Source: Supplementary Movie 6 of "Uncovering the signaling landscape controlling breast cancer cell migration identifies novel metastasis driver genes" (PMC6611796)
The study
The authors knock down about 4,200 signalling genes one at a time with siRNA in two highly motile human triple-negative breast cancer cell lines, Hs578T and MDA-MB-231, and test what each gene does in cell migration. Selected genes are then re-tested by live microscopy and single-cell tracking.

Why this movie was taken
It is the MDA-MB-231 example for siRNA against PRPF4B, a serine/threonine kinase that phosphorylates splicing components; a mock-transfected control was filmed separately. The cells stably express GFP, shown here in grey, which marks the cells and does not report any activity. About 65 h after transfection they were seeded on fibronectin-coated glass 96-well plates. Widefield imaging, 20x objective, 2x2 stitched fields shown as one panel; one frame every 12 min for about 12 h (61 frames), played at 10 frames per second. No clock or scale bar is visible in the frames supplied.

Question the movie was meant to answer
How do individual MDA-MB-231 cells move and behave over 12 h after siRNA against PRPF4B?

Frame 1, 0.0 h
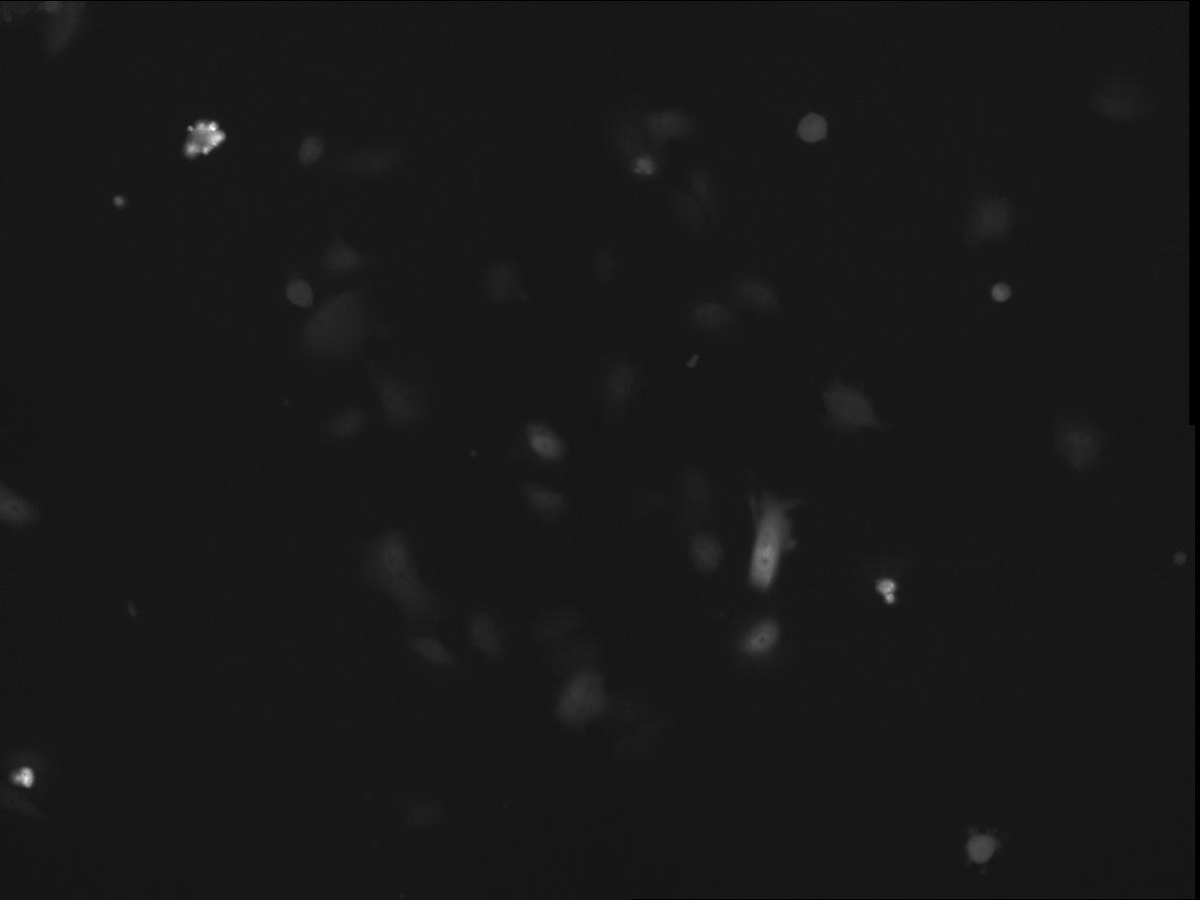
These MDA-MB-231 cells crawl as individuals, with little stable cell-cell adhesion. In such mesenchymal cells, actin polymerisation normally pushes the front forward, integrins grip fibronectin and transmit traction, and actomyosin contraction with adhesion release frees the rear. PRPF4B acts far upstream: from other work, it phosphorylates tri-snRNP proteins such as PRPF6 and PRPF31 and so supports spliceosome assembly. Any effect on motility would therefore probably come through altered transcripts and proteins. Because transfection preceded seeding by about 65 h, the movie tests an established knockdown state rather than its onset, though knockdown in each cell cannot be seen.

The population is sparse and mixed, with most cells having free substrate around them. Many are attached and spread, their GFP dim probably because they are thin or express little. One elongated cell is polarised, with slender projections at one end; these could be leading protrusions or retraction fibres, so its direction of travel is unknown. Several compact, round cells may be poorly attached, in mitosis or dying. The few very bright, lobed clusters are probably dead cells or fragments, but one frame cannot tie them to PRPF4B loss. Speed and persistence remain unknown until cells are followed, and comparison needs the separate control.

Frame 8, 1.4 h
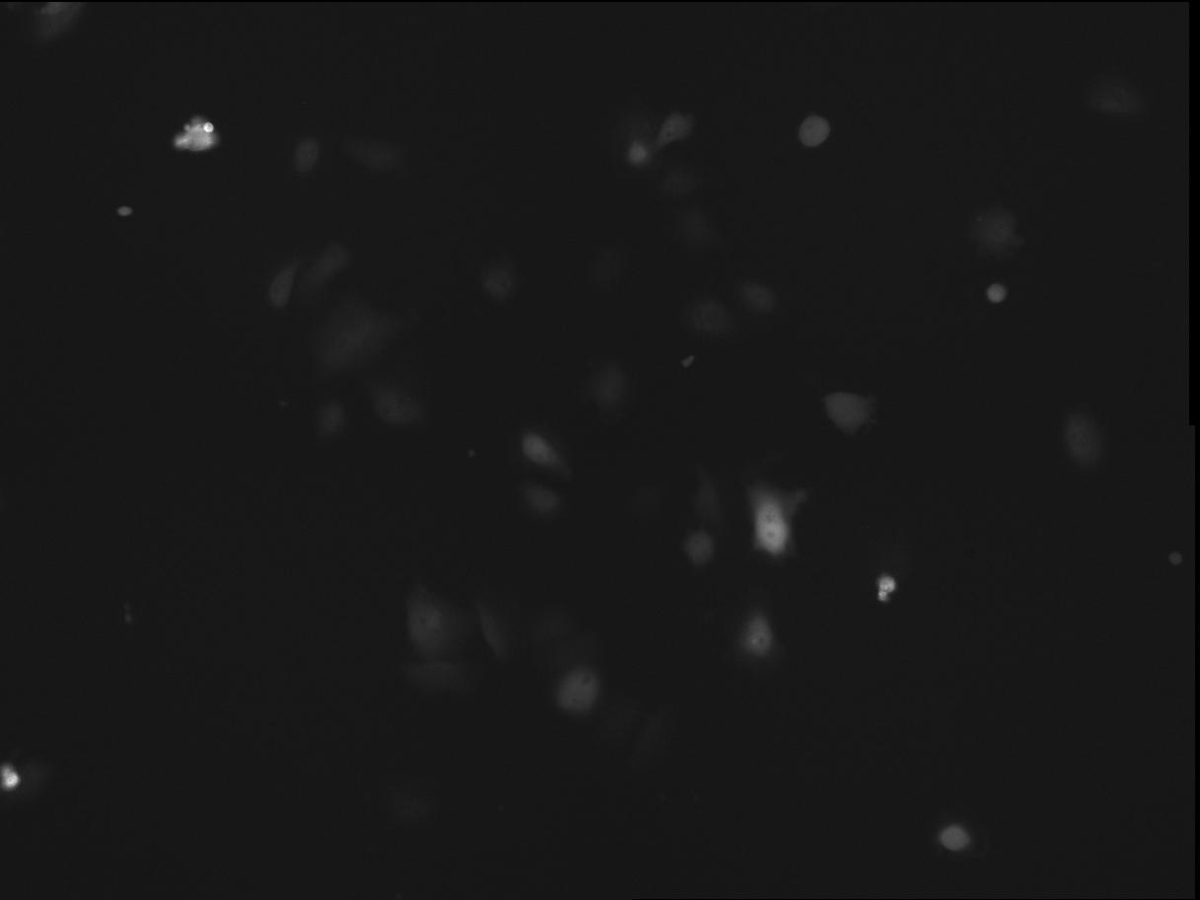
Most of these cells remodel their shape more than they travel: their bodies shift by less than a cell length in 1.4 h, though protrusion and retraction continue. The bright elongated cell settles part of the earlier doubt. Its blunt end withdraws and its body moves toward the end bearing projections, which advances little, so the cell becomes shorter and broader. That fits actomyosin contraction and rear release outpacing protrusion, with the projections probably serving as anchored frontal extensions.

A dim elongated cell further from it moves about one body length along its axis, then broadens, so substantial movement is still possible. A spiky cell pulls in its last tail around 1 h and stays put. One compact cell spreads into an elongated form, showing that roundness need not mean death; others remain round. The brightest lobed clusters rearrange without crawling, consistent with dying cells or debris. Without the control, limited displacement cannot yet be attributed to PRPF4B loss.

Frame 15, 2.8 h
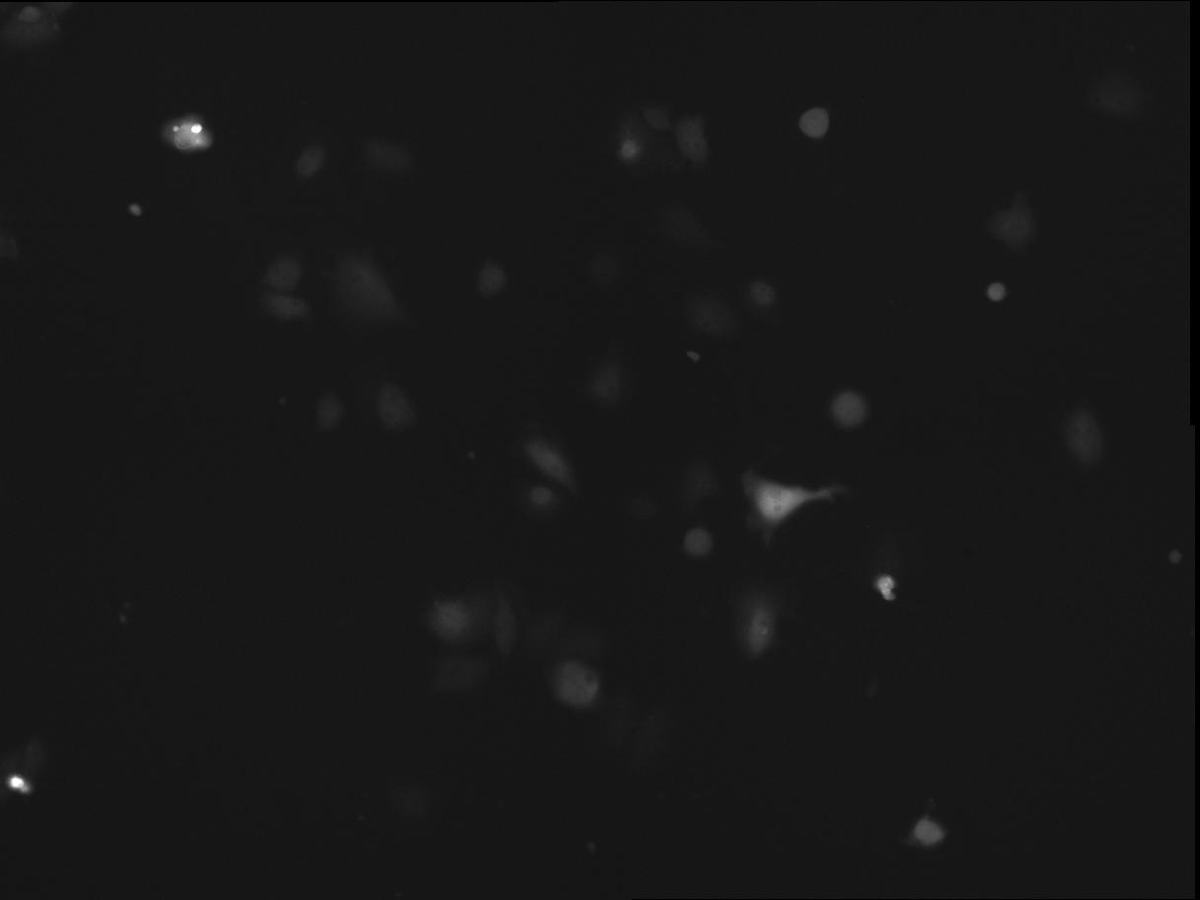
The bright cell repolarises: one corner of its former front grows sideways into a long, tapering process, clear from about 1.8 h and extended by 2.4 h. The blunt rear then shortens and the body draws toward the base of the process, shifting less than one cell length. Protrusion, probably actin-driven, and contraction still work here, but the change of axis costs net progress. This supports the earlier reading of rear release, though not a persistent front.

A spread cell near it loses its edges by about 1.6 h and stays round and in place from 2.0 h. Mitotic rounding is plausible, but loss of adhesion is too; division or respreading would help decide.

Movement varies between cells. A large dim cell elongates and advances toward two neighbours, which change orientation beside it. A compact cell drifts roughly one diameter while putting out brief spikes, so roundness does not mean immobility. None of this separates a knockdown effect from normal variation.

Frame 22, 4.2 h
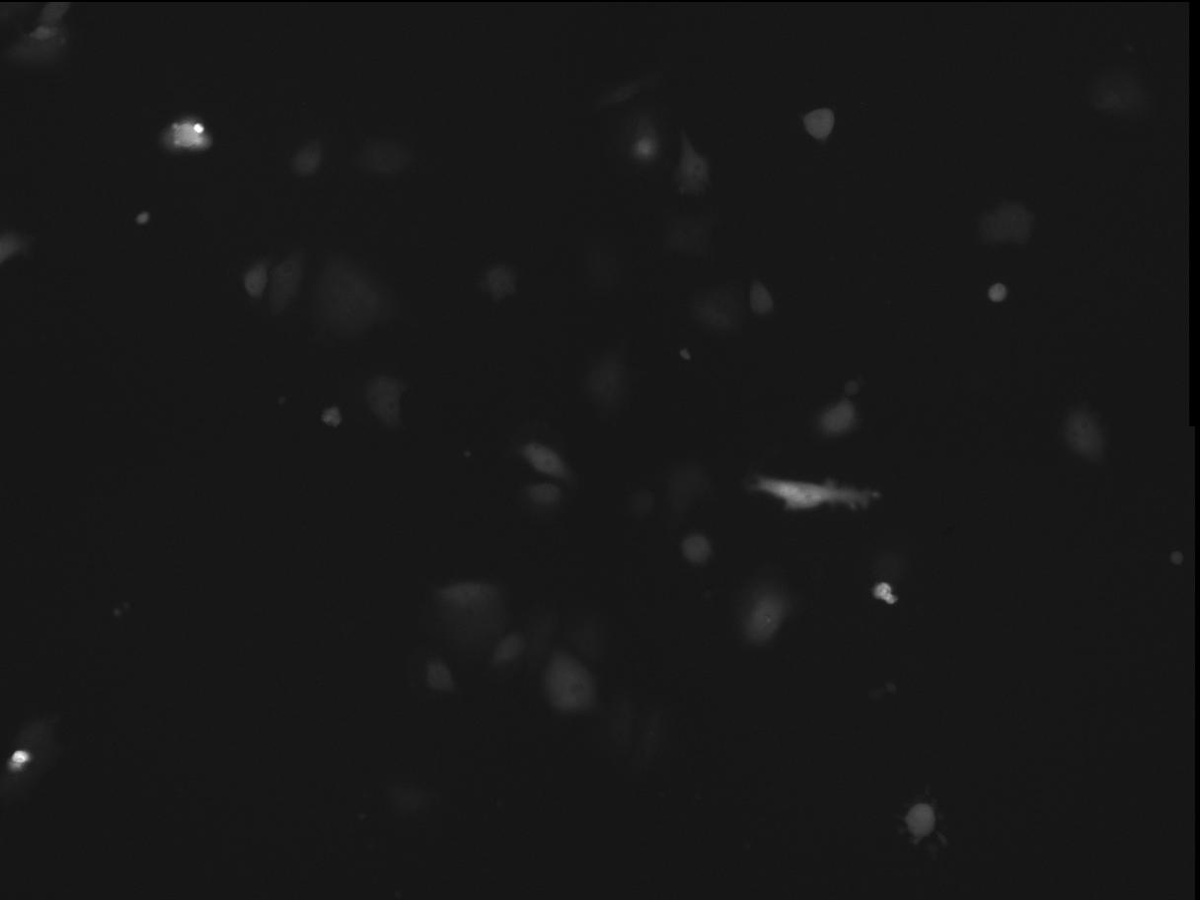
The bright cell now keeps one axis: its process continues to extend and the body follows in the same direction, while one rear corner withdraws and the other stays nearly in place. The triangular cell becomes a spindle, so stretching exceeds whole-cell travel. Protrusion and forward transport of the body are working here, probably with slow rear detachment limiting progress. The small side projections along the front suggest competing local protrusions or retraction fibres.

A round cell nearby becomes oval by 3.6 h, then bears a small lobe from 3.8 h. Unequal size argues against ordinary division; a protrusion, bleb or fragment is possible.

The large dim cell pulls in its tail and broadens, while its two neighbours line up side by side. A compact cell repeatedly extends and withdraws branched processes with little net travel, probably for lack of stable adhesion. Another dim cell shrinks abruptly around 3 h and stays small and lobed, suggesting apoptosis, though simple retraction remains possible.

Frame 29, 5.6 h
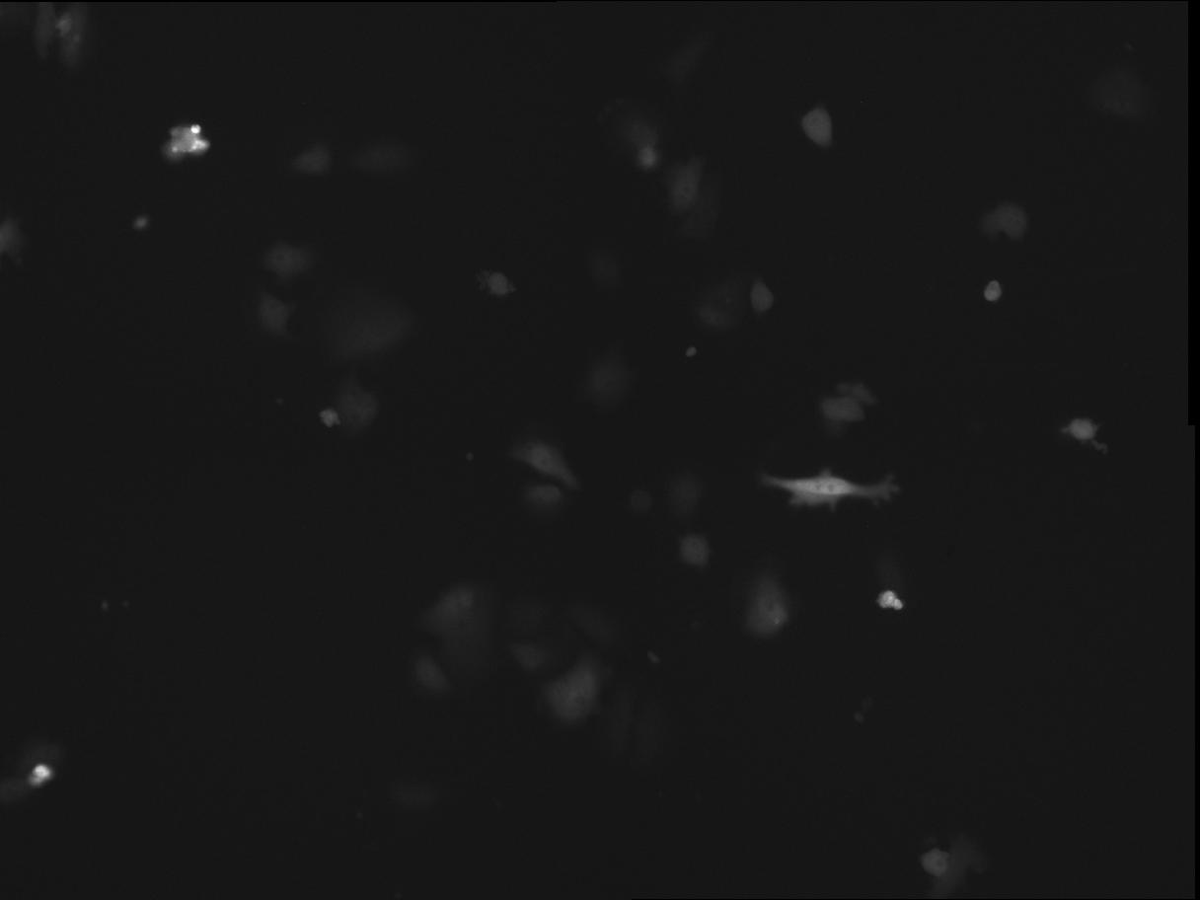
The bright cell now advances with both ends, but slowly: its front gains a small fraction of a cell length, the rear follows, and the body centres itself into a spindle. This supports slow rear release, yet protrusion has slowed too. Its front splits into several short tips and spikes arise along its flanks, so competing protrusions are probably dispersing the forward push.

The round cell's small lobe becomes irregular and spreads at about 5.4 h while the main body flattens sideways. An inert fragment is now less likely; an unequal daughter, a separate small cell or a protrusion remain possible.

Elsewhere, a spread cell and a spiky one contract abruptly between 5.4 and 5.6 h into small bodies trailing thin processes. The spread cell's footprint nearly halves within those 12 min while its GFP doubles in brightness and its total signal changes little, so the cytoplasm is gathered up rather than lost. Sudden contraction, adhesion loss or early death would all do this; the similar collapse near 3 h has not been followed by respreading. Conversely, the compact spiky cell shifts over one diameter and twice puts out a broad, dim, sheet-like extension, at 4.4 h and again at 5.4–5.6 h; the first was gone within 12 min. The two side-by-side neighbours rearrange around each other by 4.8 h, so motility persists, mostly over short distances.

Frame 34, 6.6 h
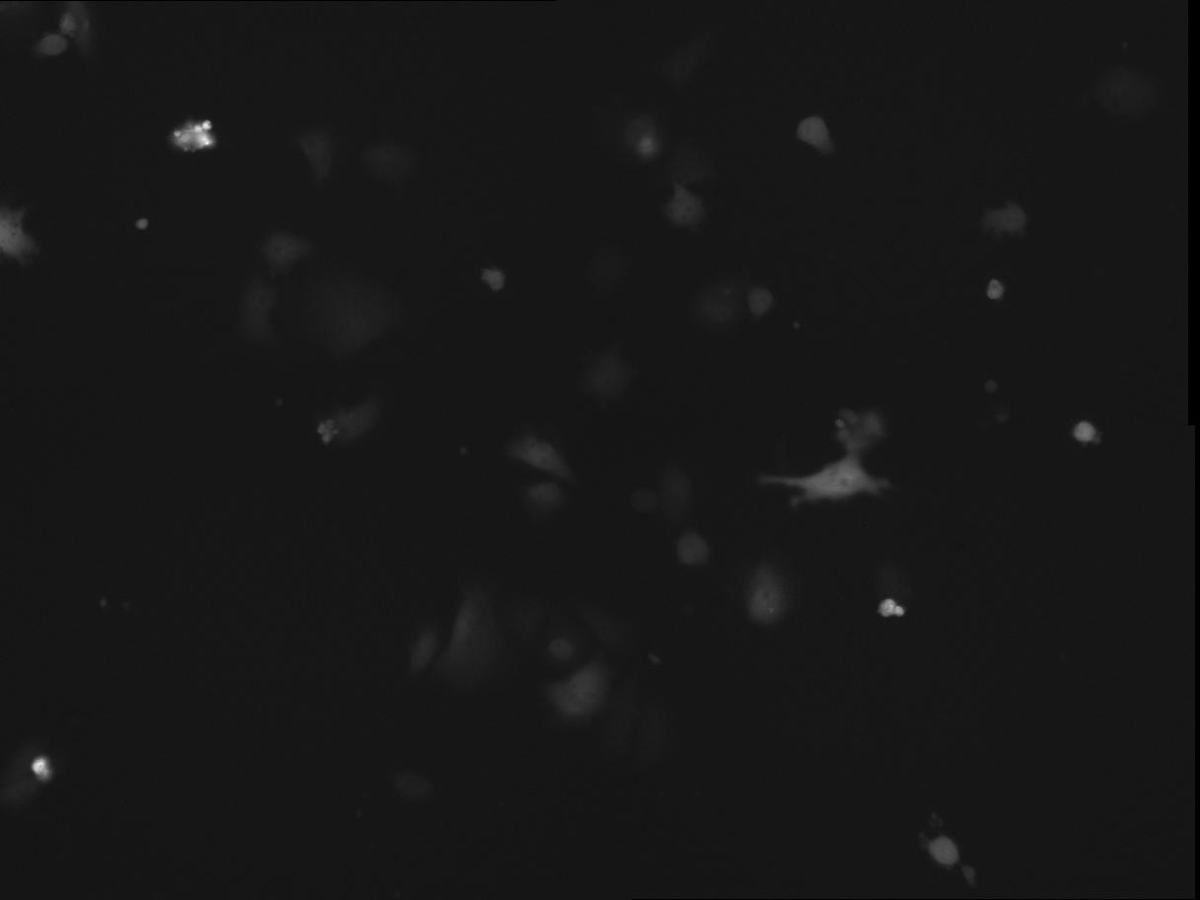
The bright cell loses its single axis again. A flank spike thickens from 5.8 h into a side process, and its base broadens into a third corner while the original front stalls and draws back slightly. The long tail barely moves, so the body shifts forward only a little. New protrusions and a still-anchored rear are probably dividing traction and cancelling progress.

The side process meets the neighbouring lobed cell by about 6.4 h. That neighbour has rounded at 6.0 h, then becomes diffuse and irregular as it shifts toward the bright cell. The brightest point at its edge is probably not part of it: a free particle leaves its resting place after 5.8 h, is crossing the gap at 6.0 h, and a similar one sits at the neighbour's edge from 6.4 h. The lobe no longer stands apart, which weakens the unequal-daughter idea; blebbing or unstable respreading is likelier. Widefield cannot separate adhesion from overlap.

The two recently contracted cells lose their trailing processes and become compact. The larger one shrinks to about 40% of its spread footprint and does not respread, which makes early death likelier than a passing contraction. A spread cell now lies against the lobed remnant of the cell that collapsed near 3 h, so living cells still reach and contact dying ones. The other compact cell's sheet proves short-lived: it is gone by about 6.0 h, leaving an oval body with changing thin processes. Extension still starts readily, but stable spreading often fails.

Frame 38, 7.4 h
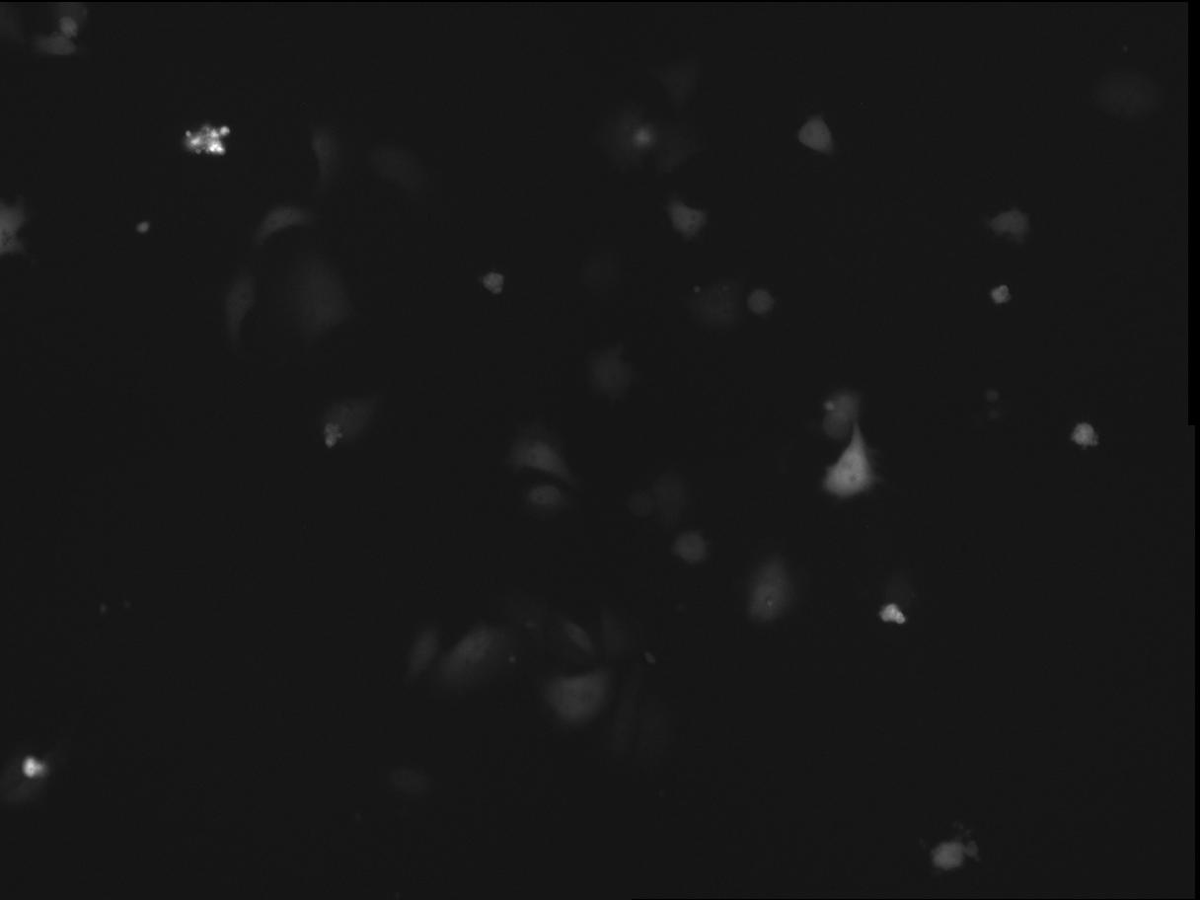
The bright cell finally frees its old long axis and repolarises along the side process. Its long tail collapses within about 12 to 24 min, the opposite tips withdraw more gradually, and by 7.4 h it is a teardrop tapering beside its neighbour. Sudden adhesion release under actomyosin tension would fit, so contraction works. Yet its body moves only a fraction of a cell length: release serves another turn, not sustained travel. The neighbour gathers from its diffuse state into two smooth, rounded lobes by 7.2 h, of which the one nearer the bright cell flattens and dims by 7.4 h; the small bright particle rides at its edge. It has not simply disintegrated, and the flattening lobe suggests that one side is trying to respread.

The large thin cell draws in its far edge and shifts toward its two flanking neighbours, which curve into crescents facing it. An unseen thin lamella, or mutual contact limiting protrusion, probably shapes them.

Lower in the population, a small round cell wedged between spread neighbours draws out into a narrow spindle from 6.8 h. Its footprint shrinks by about a third while its brightness peaks near 7.0 h, so it is narrowing in a tight gap, not spreading. A large triangular cell beyond it loses its tip and reorients. Reshaping still outruns displacement.

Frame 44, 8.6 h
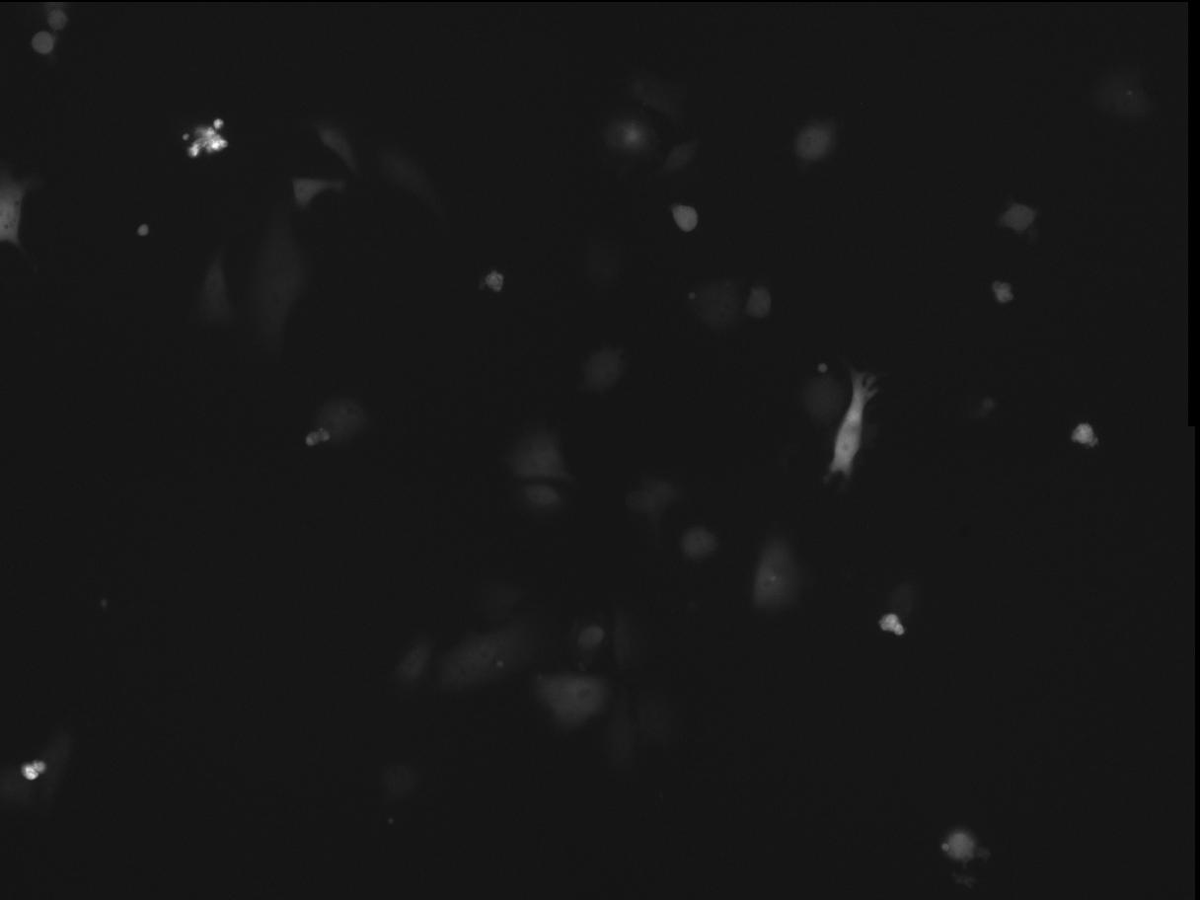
The bright cell now puts its latest turn to use. Its process lengthens past the neighbour by 7.8 h, the broad, spiky base narrows from 8.0 h, and the body is drawn forward into a spindle with a branched front and short rear projections, probably retraction fibres. Front extension, contraction and rear release are coordinated, so release here does lead on to travel, although the body still gains only about a third of its length.

The neighbour stays compact until 8.4 h, then broadens and dims, fitting respreading or thinning rather than disintegration. The bright particle carried at its edge lies clear of it by 8.6 h, as expected of loose debris that had drifted in, and not of a daughter cell.

The large thin cell stretches and shifts away from its upper neighbour, which pulls in to a small triangle; both flanking cells lose their crescent shape, supporting contact-dependent shaping. Several angular cells elsewhere round up without dividing, so adhesion loss or pre-mitotic rounding remain open.

